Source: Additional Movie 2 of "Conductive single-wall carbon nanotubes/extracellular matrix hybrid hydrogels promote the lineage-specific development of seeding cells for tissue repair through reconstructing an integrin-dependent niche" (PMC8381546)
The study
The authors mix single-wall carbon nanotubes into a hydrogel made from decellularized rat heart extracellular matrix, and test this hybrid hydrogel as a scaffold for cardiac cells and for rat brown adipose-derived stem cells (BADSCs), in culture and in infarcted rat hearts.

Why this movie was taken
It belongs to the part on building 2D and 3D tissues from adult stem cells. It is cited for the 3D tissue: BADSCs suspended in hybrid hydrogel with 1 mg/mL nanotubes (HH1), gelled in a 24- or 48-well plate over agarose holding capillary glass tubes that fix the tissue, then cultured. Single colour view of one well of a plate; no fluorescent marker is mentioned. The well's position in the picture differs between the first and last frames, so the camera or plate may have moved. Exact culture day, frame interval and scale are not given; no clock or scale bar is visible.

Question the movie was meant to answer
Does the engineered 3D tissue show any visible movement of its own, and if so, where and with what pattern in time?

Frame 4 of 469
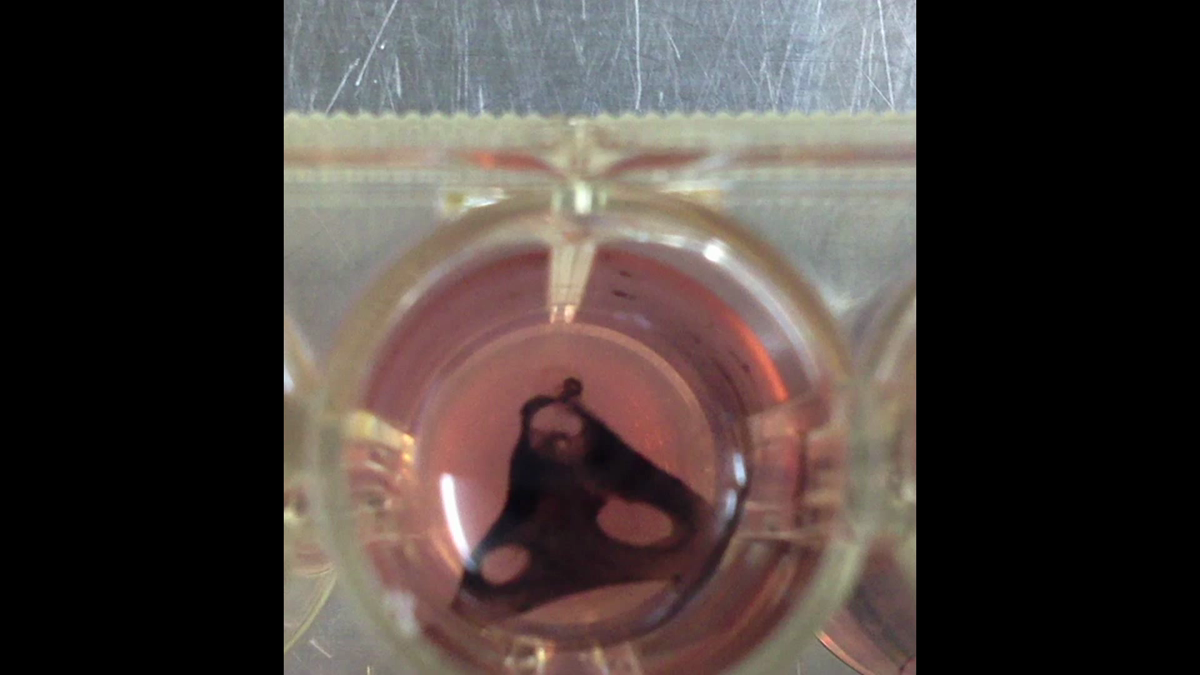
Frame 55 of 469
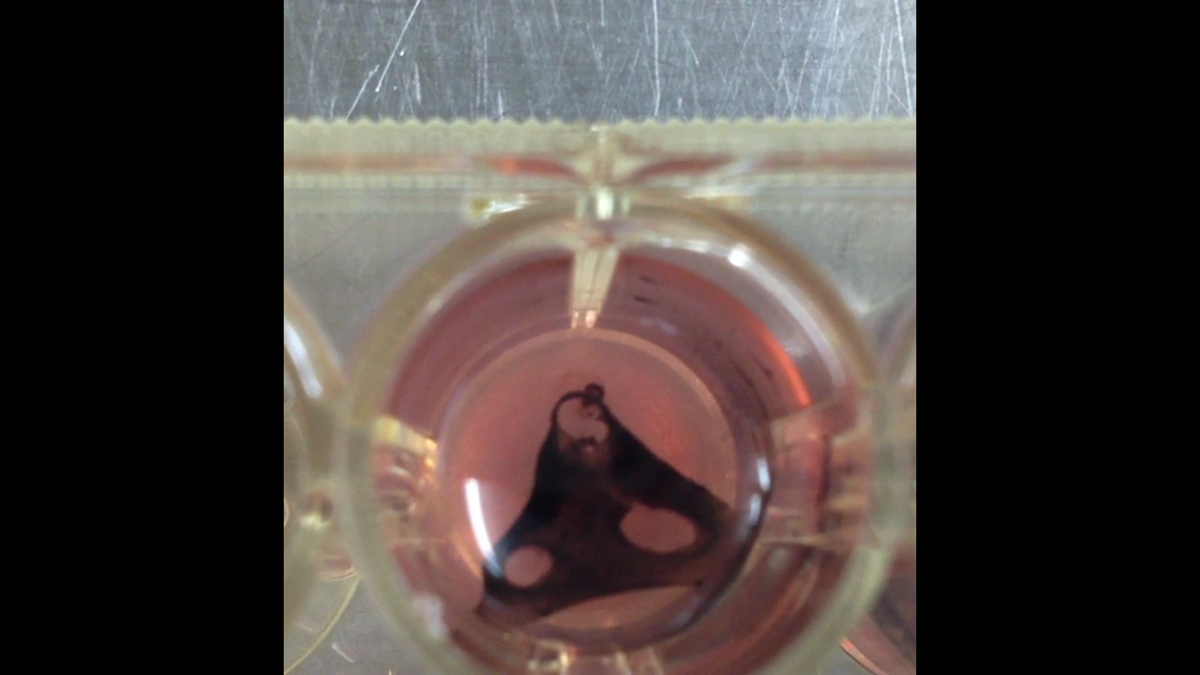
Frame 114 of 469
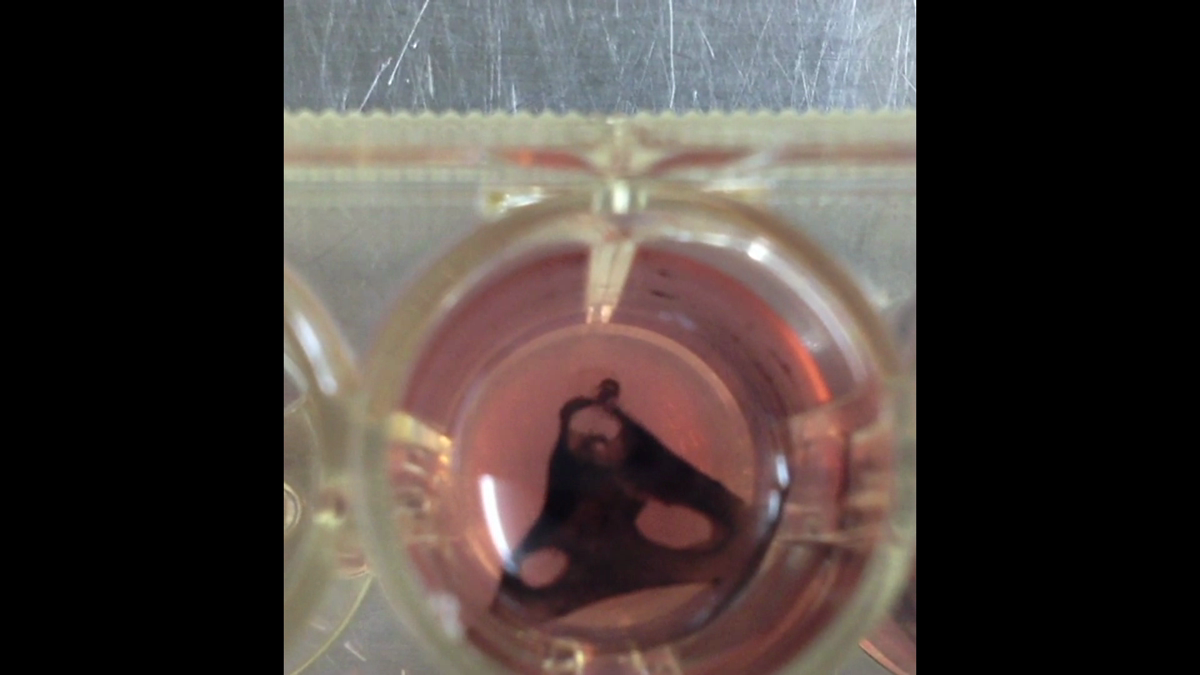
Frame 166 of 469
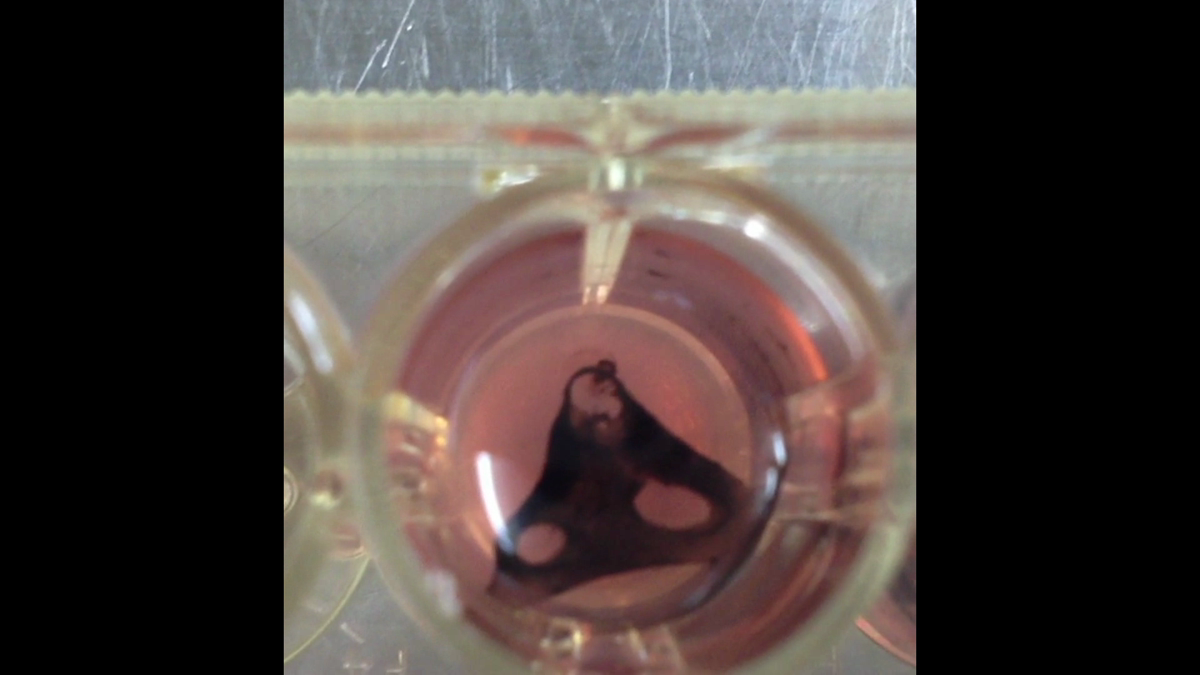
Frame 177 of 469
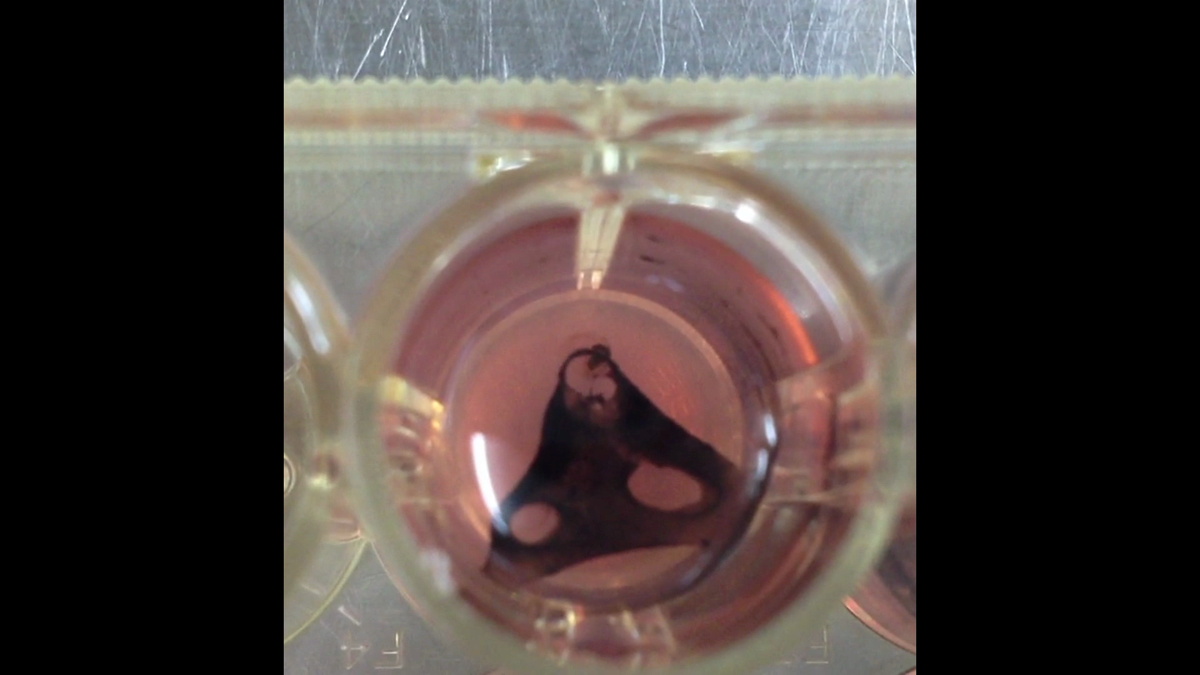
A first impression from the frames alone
Whole construct of adult stem cells in nanotube matrix beats visibly, with no pacing in view. Frames: the tissue shortens and recovers 51 times. The apical opening loses about a quarter of its height, and the smaller lower opening narrows and shifts; the well rim does not share the rhythm. Established: fibroblast traction compacts gels slowly and does not produce repeated fast twitches. Inference: many cardiomyocyte-like cells contract together strongly enough to deform a large, thick gel. That is a demanding result for brown adipose-derived stem cells. The movie cannot show that the contracting cells came from them, or that the nanotubes are needed.

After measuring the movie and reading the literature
Lab-grown heart-like tissue beats on its own
In one film, a black, nanotube-loaded gel said to hold stem cells from rat brown fat twitches about once every nine frames, 49 complete times, strongly enough to change its shape, and the paper itself already reports this beating.

The dark gel in this well beats. Some limits come first. This is one construct in one movie. There is no lineage label, myosin block or cell-free gel, and no naked-eye movie of a control. Who the beating cells are, and whether nanotubes are needed, cannot be settled here.

The picture drifts, so I measured tissue motion against a clip on the well rim. The tissue twitches throughout: 49 complete beats plus partial ones at each end, agreeing with the reader's 51. The period is 9.3 frames and varies by about 2%. At the beat frequency the tissue stands 31 to 62 times above neighbouring frequencies in its main directions, whereas reliably tracked parts of the well reach at most about twice background. Shortening takes about two frames and recovery about seven, like a muscle twitch and unlike traction or vibration. The apical opening loses 22 to 24% of its clear height by kymograph, though a cruder threshold gave 12%. The large opening loses only 3% of its area and the lower-right sheet hardly moves, so 'whole construct' is too strong.

The best explanation is cardiomyocyte-like cells contracting together. The methods describe no pacing, and the period drifts slowly, as a free-running rhythm might. The paper shows cardiac markers and calcium transients in these stem cells but also uses neonatal cardiomyocytes elsewhere, so origin stays inferred. The nanotube-free control contracts as well, seven times in 100 frames and in 307 of 450 blocks. The 2D nanotube sheet beats at one corner only. Nanotubes may help local beats join up, but this movie does not show it.

The finding is in the source paper: six of ten such tissues beat after six days, with this movie cited, and the controls beat only locally. The authors present it as a first for adult stem cells. Adipose-derived cells beating together on hydrogel were already known at cell-cluster scale. The figure that shows this construct, S12, is in a file not provided.

One detail remains. The arm around the large opening follows the apex by about one frame in 47 matched beats of 49. A second tracker confirms a delay of 0.6 to 0.7 frame at onset, widening later. Delay rises with distance along the arm, but widening with falling amplitude suits passive drag, and some patches beside the apex are just as late. Conduction waves in engineered cardiac rings are known. I give conduction one chance in five. Overall the result is real and ordinary for this paper, so its interest is low.

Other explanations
1. Camera, plate or medium vibration: under 1%. No matching rhythm in the well; converging directions; asymmetric waveform.
2. Looped or edited video: about 1%. Continuous drift, no repeats after frame 3.
3. Hidden electrical pacing: about 4%. No electrodes in view, none described. Slow period drift fits a free-running rhythm, but uneven frame timing could hide or mimic it.
4. Beating cells from contaminating or primary cardiomyocytes: about 15-20%. The same paper uses neonatal rat cardiomyocytes. The pixels do not decide.
5. Slow fibroblast traction: under 1% for the twitches, though it may explain compaction.
6. For the delayed right arm: passive viscoelastic pull about 75-80%, slow electrical conduction about 20%. The delay grows from onset to peak while amplitude falls, as drag would give. Rolling shutter is unlikely, since the lower small opening is not delayed.

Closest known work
PMC8381546 (source, opened): same phenomenon, stated outright. What is left beyond it is only measurement: beat regularity, strain and the regional delay.
PMC5290532 (opened by passages): nearest independent paper. Rat adipose stromal vascular cells on gelatin hydrogel beat first singly, then together. Differs: microscopic clusters, no nanotubes, not a large 3D construct.
PMC6854924 (opened by passages): BADSCs in decellularized-heart ECM gel without nanotubes. Same cells and base matrix; the passages returned describe no macroscopic beating.
PMC7031392 (opened by passages): travelling action-potential waves in 3D tissue rings of human iPSC cardiomyocytes. Conduction through engineered tissue with a hole is thus a known kind of event; it uses other cells and electrical or calcium readout.
PMC7810870 and PMC7415001 (search openings only): beating mouse adipose stromal cells; brown adipose stem cells on ECM-coated silk.

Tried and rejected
Threshold segmentation of the small opening: merged with bright reflections and lost in 278 of 466 frames; the apical figure rests on a kymograph instead. Right-highlight tracker: jumped. Rate per minute: rejected, as the frame interval is unknown. Vibration, looping and rolling shutter: tested or reasoned out. My first wording that the whole left side moves in step with the apex: withdrawn. It holds for the small-opening side, but patches at the left flank of the apex (x about 520, y 410-450) reach half-motion about 1-2 frames later than neighbours. Lower arc: timing too uncertain to use (standard error about 0.4 frame). In Movie S3 displacement builds over about 4 frames and returns in about 1, opposite to Movie S2; reversed playback or a different rest position was not resolved, so no claim. One S3 block with a ramp and jump was treated as an outlier.

